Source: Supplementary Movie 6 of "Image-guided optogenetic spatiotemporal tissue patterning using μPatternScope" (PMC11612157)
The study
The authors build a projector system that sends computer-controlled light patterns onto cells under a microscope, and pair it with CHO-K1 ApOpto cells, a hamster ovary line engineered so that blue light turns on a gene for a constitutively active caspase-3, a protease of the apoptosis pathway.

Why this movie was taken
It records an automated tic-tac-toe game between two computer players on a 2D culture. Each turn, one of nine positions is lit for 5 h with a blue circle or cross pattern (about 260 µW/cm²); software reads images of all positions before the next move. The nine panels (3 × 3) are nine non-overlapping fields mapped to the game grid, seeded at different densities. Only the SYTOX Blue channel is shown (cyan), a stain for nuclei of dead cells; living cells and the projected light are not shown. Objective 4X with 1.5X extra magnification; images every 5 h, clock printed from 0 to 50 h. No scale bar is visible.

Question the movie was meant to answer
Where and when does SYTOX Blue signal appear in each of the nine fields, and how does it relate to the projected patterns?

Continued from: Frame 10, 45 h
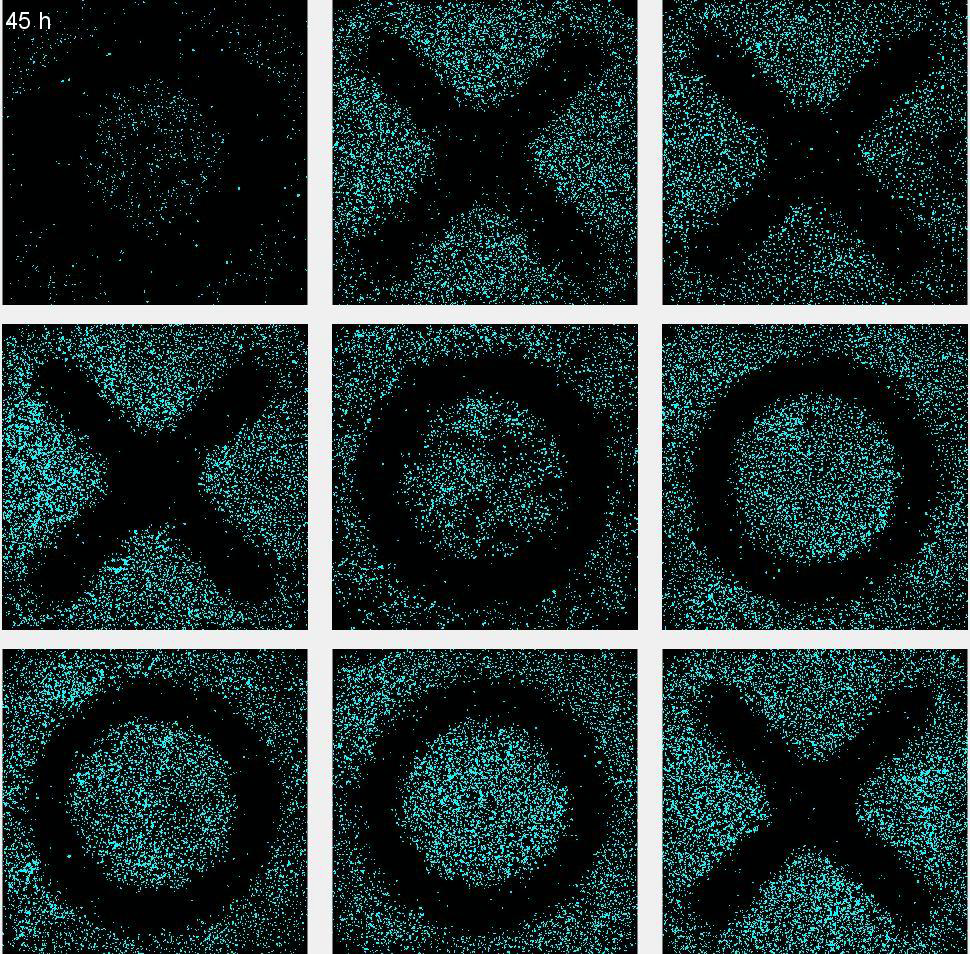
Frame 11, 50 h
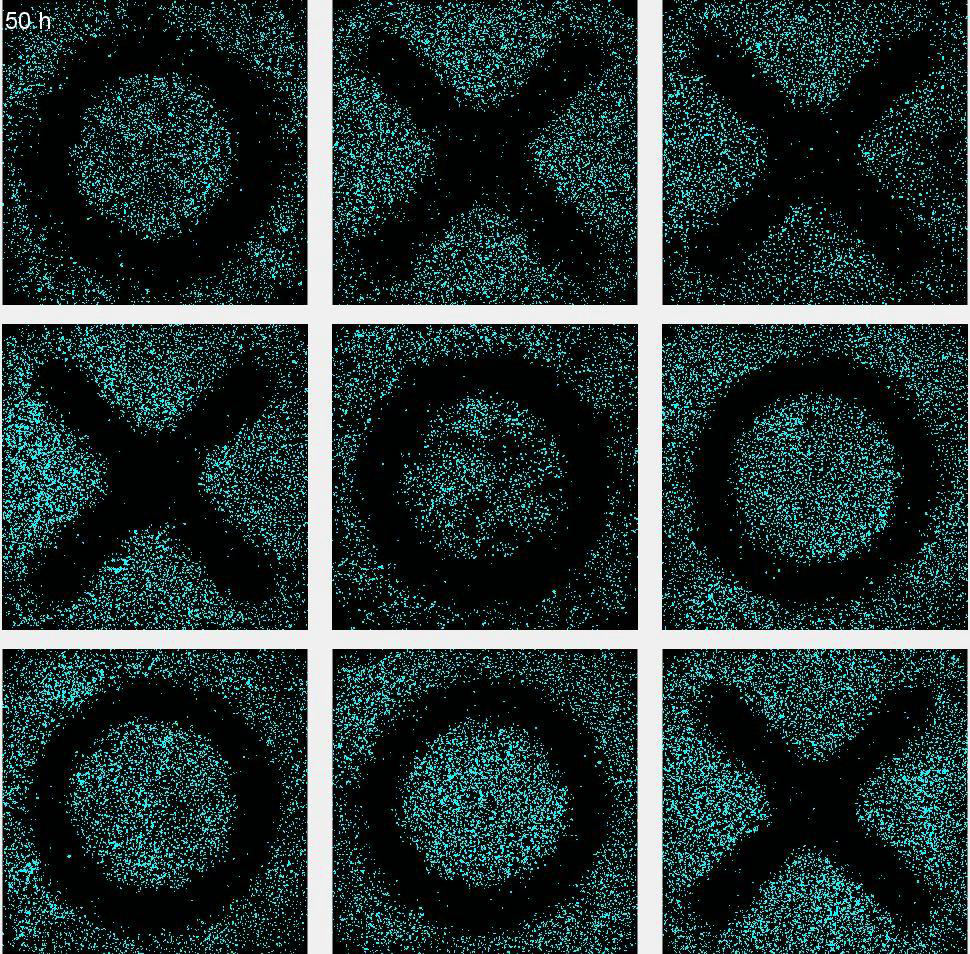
The ApOpto cells of the top-left field have now lost membrane integrity en masse, from almost 1,000 to about 3,700 SYTOX-positive nuclei, packing the central disc and filling the outer zone, which was thinly dotted at 45 h. The dead disc has widened slightly and the outer zone has crept inward, again suggesting that dimly lit cells at the pattern's edge reach a lethal caspase-3 level later. The remaining ring holds only scattered dead nuclei, so its cells have probably survived, though only a live-cell stain could confirm this.

All nine fields have now followed the same course, from sparse leakage as their light ended to mass death 5 h later, leaving five rings and four crosses, a drawn game. The timing was not constant, however: by the end of the light about a quarter of this field's dead nuclei were already stained, against about 3% in the central field 40 h earlier. Differences in final dead-nucleus density probably reflect seeding more than sensitivity. The other eight patterns are held images, so how long the spared cells stay intact remains untested.

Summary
ApOpto cells turn blue light into their own death: light switches on a caspase-3 gene, the protease dismantles the cell, and SYTOX Blue enters nuclei once the membrane fails. At 0 h all nine fields hold only scattered dead nuclei. The fields then fill one by one: central circle (10 h), top-right cross (15 h), bottom-left circle (20 h), bottom-right cross (25 h), middle-right circle (30 h), middle-left cross (35 h), bottom-middle circle (40 h), top-middle cross (45 h) and top-left circle (50 h). In all nine, including the central field at 5 h, sparse leakage came one frame before mass death (about 3,000 to 4,500 nuclei). The companion projection movie shows that the light was the inverse of each symbol, so the symbols are drawn by unlit cells lacking SYTOX, probably survivors. Fields awaiting their turn stayed mostly intact but slowly gained scattered dead nuclei. The game ended in a draw, with five circles and four crosses.

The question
SYTOX signal appears field by field, inside and outside each circle and in the four wedges around each cross, sparing the symbols. It is sparse when the 5 h light period ends (about 3 to 26% of the final count) and massive 5 h later. The 15, 30 and 40 h frames show this best, each holding finished, starting and unplayed fields; 50 h shows all nine symbols. The movie answers where and when signal appears clearly, at 5 h resolution. Its relation to light needs the companion projection movie, which matches the dead zones field by field, apart from a narrow fringe of death past the light's edge. Each finished field is repeated as an identical held image, so later deaths and later survival are untested.

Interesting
1. Most cells leak after their light has gone. In the sibling game, imaged hourly, half of the final count is reached about 6.6 to 8.3 h after light-on, though the light lasts 5 h. Cells may be committed by caspase-3 or mRNA already made; confidence in the lag is high, in commitment less. Test: vary the light duration, image every 15 min with a caspase-3 reporter, and block translation at light-off.

2. Fields lit later die sooner. Cells stained by the end of the light number about 100 to 270 in the first three fields and 700 to almost 1,000 in the last six, and the sibling game shows the same trend. Denser or older cultures, stray light or leaky expression before the turn could explain it. Test: light fields of matched density at different culture ages, with and without earlier illumination nearby.

3. Outer zones often leak later than centers, and dead zones widen slightly into the symbol. The projection looks dimmer in the outer zones, so dose may set the time to death; limited bystander killing could also contribute. Confidence is moderate. Test: calibrate the light, apply graded intensities, and mix in cells lacking the switch to see whether they die beside lit ones.

4. Dead nuclei in the unplayed top-left field rise from about 12 at 0 h to 110 by 30 h and 130 by 40 h. Fields never lit in the sibling game rise similarly, so projected symbols are not required. This could be turnover in a growing culture, leaky expression, stray light or effects of repeated imaging. Test: compare dark ApOpto and parental CHO-K1 cultures, counting live cells too.

